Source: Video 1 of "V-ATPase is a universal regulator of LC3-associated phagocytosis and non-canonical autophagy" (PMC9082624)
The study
The authors examine LC3-associated phagocytosis and related forms of non-canonical autophagy, in which LC3 is attached to single membranes such as those of phagosomes. They ask what part late endosome/lysosome components, including the V-ATPase proton pump, play in it.

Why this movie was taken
It is part of the basic live-imaging description of phagosomes. RAW264.7 cells (mouse macrophage line, treated with IFNγ overnight) were given zymosan particles opsonised with human serum (OPZ), with no inhibitor mentioned. RFP-Rab7 (red) marks late endosomes; GFP-hLC3A (green) reports human LC3A. Zymosan itself is not said to be labelled. Panels left to right: RFP-Rab7, GFP-LC3A, merge. Spinning-disk confocal z-stacks were taken every 30 s; whether a single plane or a projection is shown is not stated. The printed clock (min:s) runs from 00:00 to 09:00 over 19 frames; whether zero is the moment of particle addition is not stated. Playback is 4 frames/s. There is no scale bar in the frames shown.

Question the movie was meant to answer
Do the Rab7 and LC3A signals change at phagosomes over time, and if so, when and where does each change?

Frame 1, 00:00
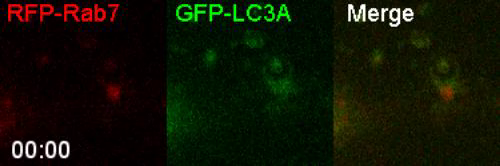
RAW264.7 macrophages, primed with IFNγ, engulf serum-opsonised zymosan, probably largely through complement and Fc receptors. Actin drives the membrane around each yeast-wall particle and seals it into a phagosome. As a phagosome matures, its early Rab5 identity normally gives way to Rab7, a GTPase that recruits the machinery for fusion with late endosomes and lysosomes, while the V-ATPase acidifies the lumen. In LC3-associated phagocytosis, other work shows that NADPH oxidase activity and V-ATPase–ATG16L1 binding direct LC3 lipidation onto this single membrane. The movie asks when and where Rab7 and LC3A change at the phagosome.

At the start, neither marker forms a strong coat around a particle. GFP-LC3A faintly outlines a round, dark-centred structure, probably zymosan being enclosed or recently enclosed. This weak rim could be cytosolic LC3A in a thin layer of cytoplasm rather than lipidated protein. LC3A is somewhat stronger along one side, where Rab7 is concentrated in a compact spot, probably a late endosome or cluster lying beside the structure; Rab7 does not yet encircle it. Other small bodies, including one at the structure's edge, give weak signal in both channels and could be vesicles or autofluorescent zymosan.

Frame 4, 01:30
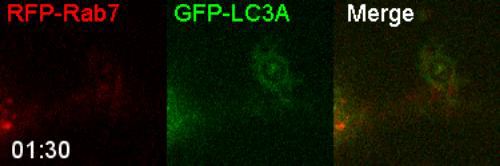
The macrophage now surrounds the particle more completely, probably finishing engulfment, but the phagosome has not clearly taken on late-endosomal or LC3-lipidated identity. At the start, GFP-LC3A was heaviest on one side. By 01:00 it forms a broad, weak halo all around a dark ring. The small body first seen at the ring's edge lies in its middle from 00:30 and stays there. That body is therefore probably part of the particle, perhaps autofluorescent zymosan, rather than a neighbouring vesicle. The halo's width and faintness suit cytosolic LC3A in the enclosing cytoplasm better than a membrane coat.

The compact Rab7 body is still nearly as bright at 00:30, then falls to roughly half by 01:00 and spreads into a dim patch along the same side. At 01:30 only faint, patchy Rab7 lies beside the particle. The late endosome may have dispersed into smaller vesicles, moved away or left focus; fusion is possible, but no closed Rab7 rim shows delivery. Rab7 puncta sharpen in the neighbouring cell region at 01:30, probably late endosomes moving or coming into focus.

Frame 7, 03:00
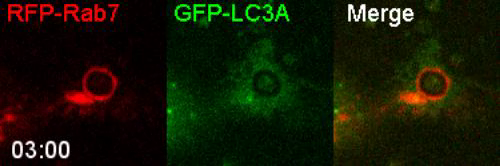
The phagosome has taken on late-endosomal identity: Rab7 forms a faint rim at 02:00, a complete ring by 02:30 and a stronger one at 03:00. This shows the particle is enclosed in a maturing compartment. Rab7 probably arrives in two ways, by recruitment from the cytosol through its activator Mon1–Ccz1 and by fusion of late endosomes.

Late endosomes gather against one side as the rim appears, and by 03:00 they form a dense, elongated cluster touching it. They are probably carried in along microtubules; individual arrivals and fusions are not resolved. More of the macrophage's cytoplasm also comes into view, its LC3A-positive area more than doubling since 01:30, so cell spreading or a focus shift may add to the brightening. The LC3A haze beside the particle rises only slightly while the Rab7 rim more than doubles between 02:00 and 03:00, so focus alone is unlikely to make the ring.

LC3A does not follow. It stays diffuse in the surrounding cytoplasm and is brightest just outside the Rab7 ring, not on it, which supports the earlier cytosolic reading. A small LC3A spot near the Rab7 cluster at 03:00 could be an autophagosome. Here, Rab7 acquisition precedes any visible LC3A coat.

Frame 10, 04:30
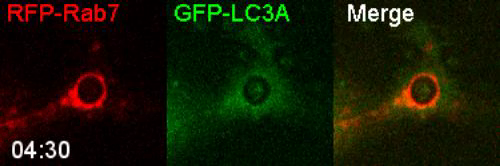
The phagosome keeps maturing as late endosomes draw in against it. The dense Rab7 cluster that lay beside it at 03:00 shortens and flattens onto the membrane, while the ring thickens, most strongly on that side. This suggests docking followed by fusion or membrane exchange, perhaps through Rab7 effectors and the HOPS tether. No single fusion is resolved, though, so vesicles packed tightly against the membrane could give the same thickening.

A faint Rab7-positive tract links the cluster to the Rab7-rich region beyond from 03:30, probably late endosomes or tubules moving along microtubules. The phagosome itself shifts steadily toward that side while small nearby LC3A-channel bodies hardly move, so stage drift is unlikely. Dynein recruited through Rab7–RILP could be pulling it inward, although cell movement is possible.

LC3A remains diffuse with no rim, and the small spot near the cluster has faded. About two minutes after the Rab7 ring closed, LC3A lipidation is still not detectable here.

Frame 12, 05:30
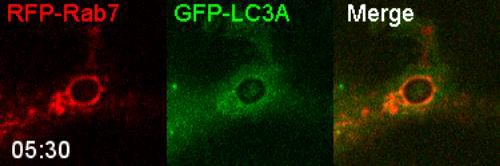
The phagosome keeps its late-endosomal identity while the late endosomes docked on it partly separate. The Rab7 cluster pressed against the membrane at 04:30 draws out into a wedge by 05:00, then resolves by 05:30 into a clump of small bodies joined to the ring by thin Rab7-positive links. At least part of the earlier thickening was therefore tightly packed vesicles rather than fused membrane. The links could be brief "kiss-and-run" contacts or tubules retrieving membrane, but neither fusion nor fission is resolved. A second, faint Rab7 strand appears on another side, running toward the phagosome along an arm of cytoplasm but not yet clearly touching it; probably late endosomes or tubules approaching along microtubules.

The ring becomes oval, with its long axis roughly toward the clump, as both keep moving toward the Rab7-rich region. Motor pulling on the membrane could stretch it, although an oval zymosan particle turning would look the same.

LC3A is slightly stronger in the cytoplasm around the phagosome and clump, and its brightest zone, until now just outside the Rab7 ring, shifts inward onto it. By 05:30 the membrane away from the clump is marginally brighter than the cytoplasm beyond. This may be the first trace of an LC3A coat, about three minutes after the Rab7 ring closed, but it is too weak to separate securely from cytosolic haze.

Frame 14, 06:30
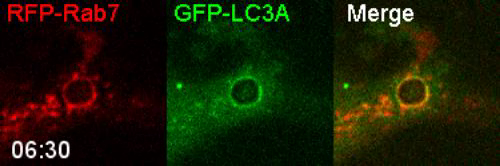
The phagosome now clearly acquires LC3A. The trace seen at 05:30 becomes a definite, weak rim around most of the membrane by 06:00 and a thin, nearly complete ring by 06:30, about four minutes after the Rab7 ring closed. The Rab7 membrane was already sharply resolved two minutes before any LC3A trace, so refocusing alone is unlikely to explain it. LC3A is weakest beside the Rab7 clump at first, with no visible train of LC3A vesicles docking. This favours lipidation in place over autophagosome fusion, probably through V-ATPase recruiting ATG16L1, although neither is labelled here.

Meanwhile the Rab7 ring begins to fade and becomes uneven, and the docked late endosomes separate from it, leaving a dark gap by 06:30. The second Rab7 strand instead meets the opposite part of the membrane in a narrow, pointed contact at 06:00; by 06:30 it is broken near the phagosome, leaving a small Rab7 body on the rim. It could be delivering or retrieving membrane. Nearby Rab7 bodies stay bright, which argues against bleaching alone; Rab7 may be leaving through GTP hydrolysis or membrane retrieval. Both markers still overlap, so LC3A joins a Rab7-positive phagosome as Rab7 begins to fall. The ring also rounds up, consistent with released pulling or with the particle turning.

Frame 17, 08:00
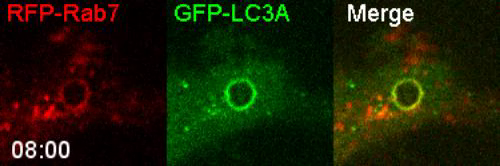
The phagosome exchanges its dominant coat: LC3A builds from a thin rim into a bright, continuous ring by 07:30, while Rab7, still a clear ring at 07:00, weakens to a faint, patchy rim by 08:00. Opposite changes on one membrane argue against focus loss, and nearby Rab7 bodies stay bright, so bleaching alone is unlikely. LC3A strengthens around the whole circumference, which again favours lipidation in place, with Rab7 probably released or retrieved. The order does not show that LC3A displaces Rab7.

The separation of late endosomes at 06:30 was only temporary: they touch the membrane again at 07:00 and line one side at 07:30. There the phagosome draws out into a short LC3A-positive projection beside the Rab7 bodies, and by 08:00 it has rounded up and the projection is gone. This could be a tubule retrieving membrane or a briefly docked LC3A-bearing vesicle; scission is not resolved. Small LC3A puncta now lie among the late endosomes, of unknown origin.

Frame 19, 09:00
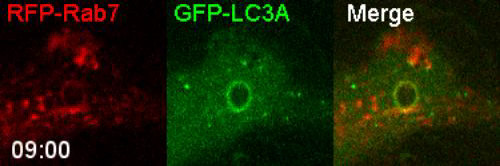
The phagosome ends the movie still coated with LC3A and largely stripped of Rab7, but the LC3A coat is past its peak. Its rim, measured above the cytoplasm, falls by about a quarter by 08:30 and nearly half by 09:00, while the neighbouring LC3A spot and the cytosolic LC3A hold steady, so bleaching alone is unlikely. ATG4 could be delipidating LC3A (in other cells ATG4D is the main delipidating form [PMC8408152]), or membrane may be leaving. The ring also narrows into an oval, its mean radius about a tenth smaller than at 08:00, consistent with shrinkage through membrane retrieval, but a turning particle or focus shift could both narrow and dim it.

Late endosomes remain engaged. The clump beside the phagosome stretches into a line reaching its edge by 08:30, and by 09:00 an elongated Rab7 body lies along that side, probably a tubule or aligned vesicles on microtubules. Elsewhere the Rab7 rim is barely visible, so this looks like local contact, not renewed Rab7 recruitment; fusion is unresolved. On the far side, the earlier Rab7 strand has condensed into bright bodies away from the phagosome, and LC3A puncta of unknown origin appear near them.

In this one phagosome, Rab7 arrives first, a clear LC3A rim follows about three and a half minutes after the Rab7 ring closes, and Rab7 falls as LC3A builds.

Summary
An IFNγ-primed macrophage encloses opsonised zymosan, converts the phagosome to a late endosomal compartment, then coats it with LC3A. Until 01:30, LC3A is only a cytosolic haze around the particle, without a Rab7 rim. Rab7 appears at 02:00, encircles the phagosome by 02:30, and holds near its maximum from 03:30 to 05:30, probably through recruitment by Mon1–Ccz1 and late endosome fusion. Late endosomes crowd against one side from 03:00, partly separate by 05:30–06:30, then return; a second Rab7 strand touches another side at 06:00. The phagosome meanwhile moves toward a Rab7-rich region, perhaps by dynein.

LC3A leaves a possible trace on the membrane at 05:30, forms a clear rim at 06:00, a nearly complete ring at 06:30, and peaks at about 08:00. Its growth around the whole membrane suggests lipidation in place; other work implicates V-ATPase–ATG16L1, unlabelled here. Rab7 begins to fall at about 06:00 and is barely visible on most of the rim by 09:00. LC3A dims after 08:00 but remains, as the ring gets smaller.

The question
Yes: both signals change at the phagosome, in sequence. Rab7 encircles it at 02:00–02:30 (near maximal by 03:30) while LC3A stays diffuse through 04:30. LC3A appears on the same Rab7-positive membrane between 05:30 and 06:00, three to three and a half minutes after the Rab7 ring closes. It builds until 08:00 while Rab7 falls, most steeply after 07:30; at 09:00 LC3A dominates.

For this phagosome the order is clear. In the companion LAMP1 movie, LAMP1 also encircles a phagosome before LC3A does. The answer is partial beyond that: there is one phagosome here, particle-addition time is unknown, and a faint early LC3A coat could hide in cytosolic haze. The movie shows neither lipidation itself, V-ATPase involvement, nor that Rab7 is required for LC3A or that LC3A removes Rab7.

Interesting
1. Rab7 leaves this phagosome as LC3A builds, while nearby late endosomes stay bright. LC3A might recruit a Rab7 GAP, such as the LC3-binding Armus (TBC1D2A) [PMC3898768]. The two changes start within about 30 s of each other, the frame interval, so which leads is unresolved; the link is a guess. Test whether Rab7 persists in cells with ATG16L1 unable to support single-membrane lipidation (K490A [PMC5813257]), or without Armus.

2. Late endosomes dock on one side, separate and return, as the phagosome travels toward the Rab7-rich region. They could deliver membrane by repeated partial fusion along microtubules. I am fairly sure of the contacts, unsure of fusion. Test with preloaded fluid cargo entering the phagosome, HOPS depletion, and nocodazole or dynein inhibition.

3. At 07:30 a short LC3A-positive projection forms beside the late endosomes and is gone by 08:00; the ring's mean radius then falls, by about a sixth between 07:30 and 09:00, and its LC3A dims. The LC3A-coated phagosome in the companion LAMP1 movie also shrinks, but without LC3A loss. LC3A-coated membrane may be retrieved by tubulation. Confidence is low, since a docked vesicle, focus shift or particle rotation could mimic this. Test with faster volumetric imaging, a membrane marker and labelled zymosan.

